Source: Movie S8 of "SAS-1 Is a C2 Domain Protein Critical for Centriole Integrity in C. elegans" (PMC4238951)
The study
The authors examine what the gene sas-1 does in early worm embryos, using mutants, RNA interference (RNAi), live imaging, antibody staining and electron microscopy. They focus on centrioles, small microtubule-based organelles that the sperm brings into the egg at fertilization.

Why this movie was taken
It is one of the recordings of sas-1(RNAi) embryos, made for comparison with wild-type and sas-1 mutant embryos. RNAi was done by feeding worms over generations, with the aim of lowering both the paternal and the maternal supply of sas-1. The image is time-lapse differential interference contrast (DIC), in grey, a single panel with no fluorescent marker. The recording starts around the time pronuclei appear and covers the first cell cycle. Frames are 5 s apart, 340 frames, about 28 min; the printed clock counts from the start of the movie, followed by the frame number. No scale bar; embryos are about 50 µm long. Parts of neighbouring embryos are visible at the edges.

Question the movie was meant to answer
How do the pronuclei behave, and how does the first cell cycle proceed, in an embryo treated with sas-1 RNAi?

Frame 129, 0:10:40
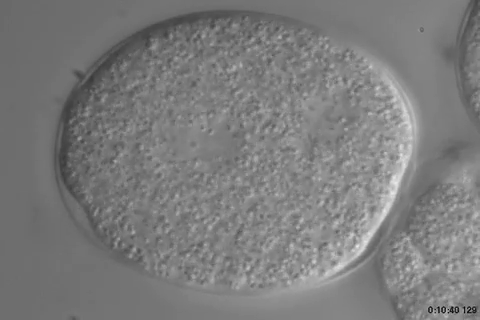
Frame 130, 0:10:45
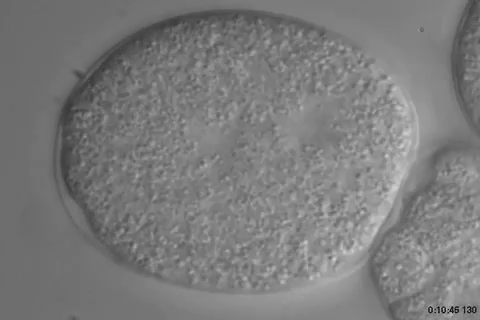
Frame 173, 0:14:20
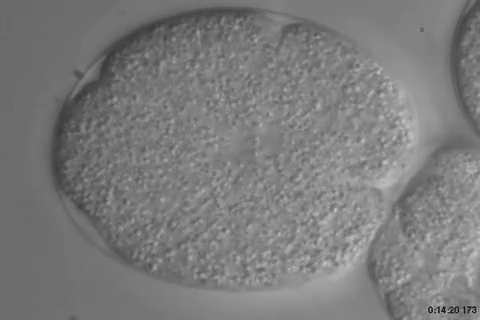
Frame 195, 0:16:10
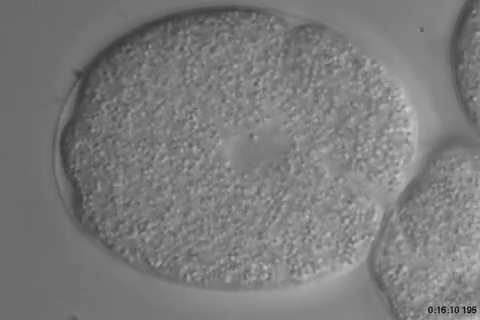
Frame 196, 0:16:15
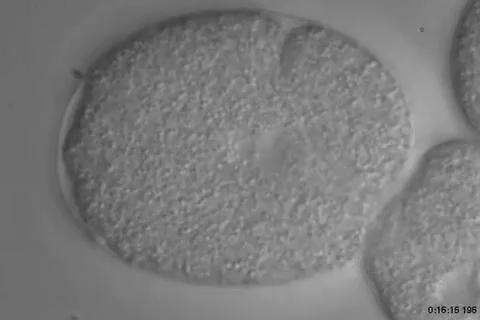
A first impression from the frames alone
One radial array, rather than none or two, organises the cytoplasm in the first mitosis. Seen: around frame 146, granules and clear streaks radiate from one mid-cell territory. Some oblique alignment of granules in the larger half remains at frames 155-165. No second focus is visible. Known: astral microtubules align yolk granules in DIC, and a single organiser gives a monopolar array. Inference: one focus of microtubule organisation probably survives or arises late. That suggests partial or unequal centrosome loss, or chromatin-driven nucleation, rather than a complete absence of microtubule organisation. An array visible only after breakdown would also explain why the pronuclei had stalled earlier.

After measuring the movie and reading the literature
A star-shaped array seen only after nuclear breakdown
In one worm egg depleted of the centriole gene sas-1, no steady star-shaped arrangement of the cytoplasm could be measured while the two parental nuclei were intact, but soon after they broke down one appeared at mid-cell, as the two clear nuclear remnants drew together without fusing.

What could not be tested comes first. This is one embryo (1 of 1 of its class) with no tubulin, DNA or centrosome marker, so the source of the array is inferred.

In a normal worm zygote the sperm's centrioles form two asters that gather the pronuclei and become spindle poles. Losing sas-1 weakens those centrioles. Here the pronuclei approach but never meet, and their envelopes break down while they are about 15-17 µm apart.

The reported radial array is real. A score of granule orientation at mid-cell averages 0.009±0.018 before breakdown and 0.069±0.009 in 7 of 7 windows starting at frames 133-169, then falls to 0.012. It is positive in 8 of 8 octants and out to about 80 px. The same measure finds two centres in the wild-type spindle and one in S3, S5 and S7.

The description needs correcting. There are two clear patches, each traceable to a pronucleus. They close from about 15 to 6 µm in about 80 s after breakdown, then sit 4-5 µm apart without fusing. In frames 131-135 two centres on the remnants fit better (0.048-0.053) than any single centre (0.034-0.037; random pairs at most 0.036). In the other four windows one centre wins or ties, so two starting centres are only suggested.

Timing is the informative part, with limits. Just before breakdown, models centred on the pronuclei score no better than random, whereas S7 and S3 already show order around pronuclear meeting. Against this, S5 also lacks a stable early peak, one early window in S8 touched 0.082, and the measure misses early asters in wild type. A weak early aster is therefore possible. Inward granule flow was weak.

Late onset fits the reader's proposal, and would fit nucleation around chromatin or released nuclear contents (about 50%). A weak MTOC maturing in mitosis is nearly as likely (about 40%). The paper found that about 56% of affected embryos have no MTOC and no centriolar or PCM focus; the others leave that rival open.

The paper counts this severe class within its monopolar embryos and describes slow pronuclei, but in what I read not the late array or the gathering after breakdown. Single asters in centriole mutants are known, and spindle microtubules persist with reduced gamma-tubulin (abstract). I rate it a new case of a known kind.

The decisive test is live tubulin, histone and SPD-5 in severe sas-1(RNAi) embryos: does growth start at both chromatin sets, without a SPD-5 focus?

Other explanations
1. A weak surviving or late-maturing MTOC, centriolar or acentriolar PCM, becoming strong only in mitosis (about 40%). For: the paper scores this severe class within the monopolar embryos; about 44% of affected RNAi embryos are not in the no-MTOC group; sas-1 mutants sometimes have MTOCs without centriolar markers; late scores are nearly as high as S7 (0.085-0.097 against 0.110); one centre wins in 136-139 and 151-161; one aster could reel in both chromatin sets. Against: pronuclei fail to meet, no steady order just before breakdown.
2. Two small, close MTOCs or a tiny bipolar figure (about 7%). For: patches 4-5 µm apart, one and two centres tie in two windows. Against: both patches trace back to the two pronuclei.
3. Artefact of DIC shear, compression or refocus (about 3%). Against: bias removed, 8 of 8 octants positive, random positions and earlier frames near zero, about 40 frames long, wild type gives two peaks.

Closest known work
Nearest opened: PMC4238951 (source, passages opened): same movie; reports the monopolar and no-MTOC classes. Left as new: measured radial order only after breakdown in a severe embryo, and two remnants gathering without fusing. PMC5342823 (SAS-7, passages opened): single aster with chromosomes around its periphery in the first mitosis; similar single array, but from a centriole-duplication defect, no late onset in the passages read. PMC12599939 (sas-1 null, passages opened): centriole integrity after assembly; passages read do not describe this. PMC6417861 (passages opened): zygotes lacking centrosomes, studied for polarity; passages read do not describe mitotic arrays. PMC3254605 (abstract only): gamma-tubulin-depleted C. elegans embryos still have many spindle microtubules. Toya et al. 2011, cited in PMC6417861, concerns from memory AIR-1 and chromatin-stimulated microtubules; not found by the search and not opened, so a lead only, and one that could make the chromatin reading already known.

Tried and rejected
First radial map used an automatic mask and picked up the border with the neighbouring embryo; replaced by a fixed inner ellipse. Maxima after about frame 229 lie on the cleavage membrane and were not counted. Phase-correlation flow failed on a software argument; template matching gave only a weak inward flow at 131-137, nothing at 139-149. Small-ring maxima at (233,151), (254,132) and (250,150) did not resolve one focus from two. Dropped: that the cell never has two organising centres, that the two-centre stage is established, and that there is no aster before breakdown.

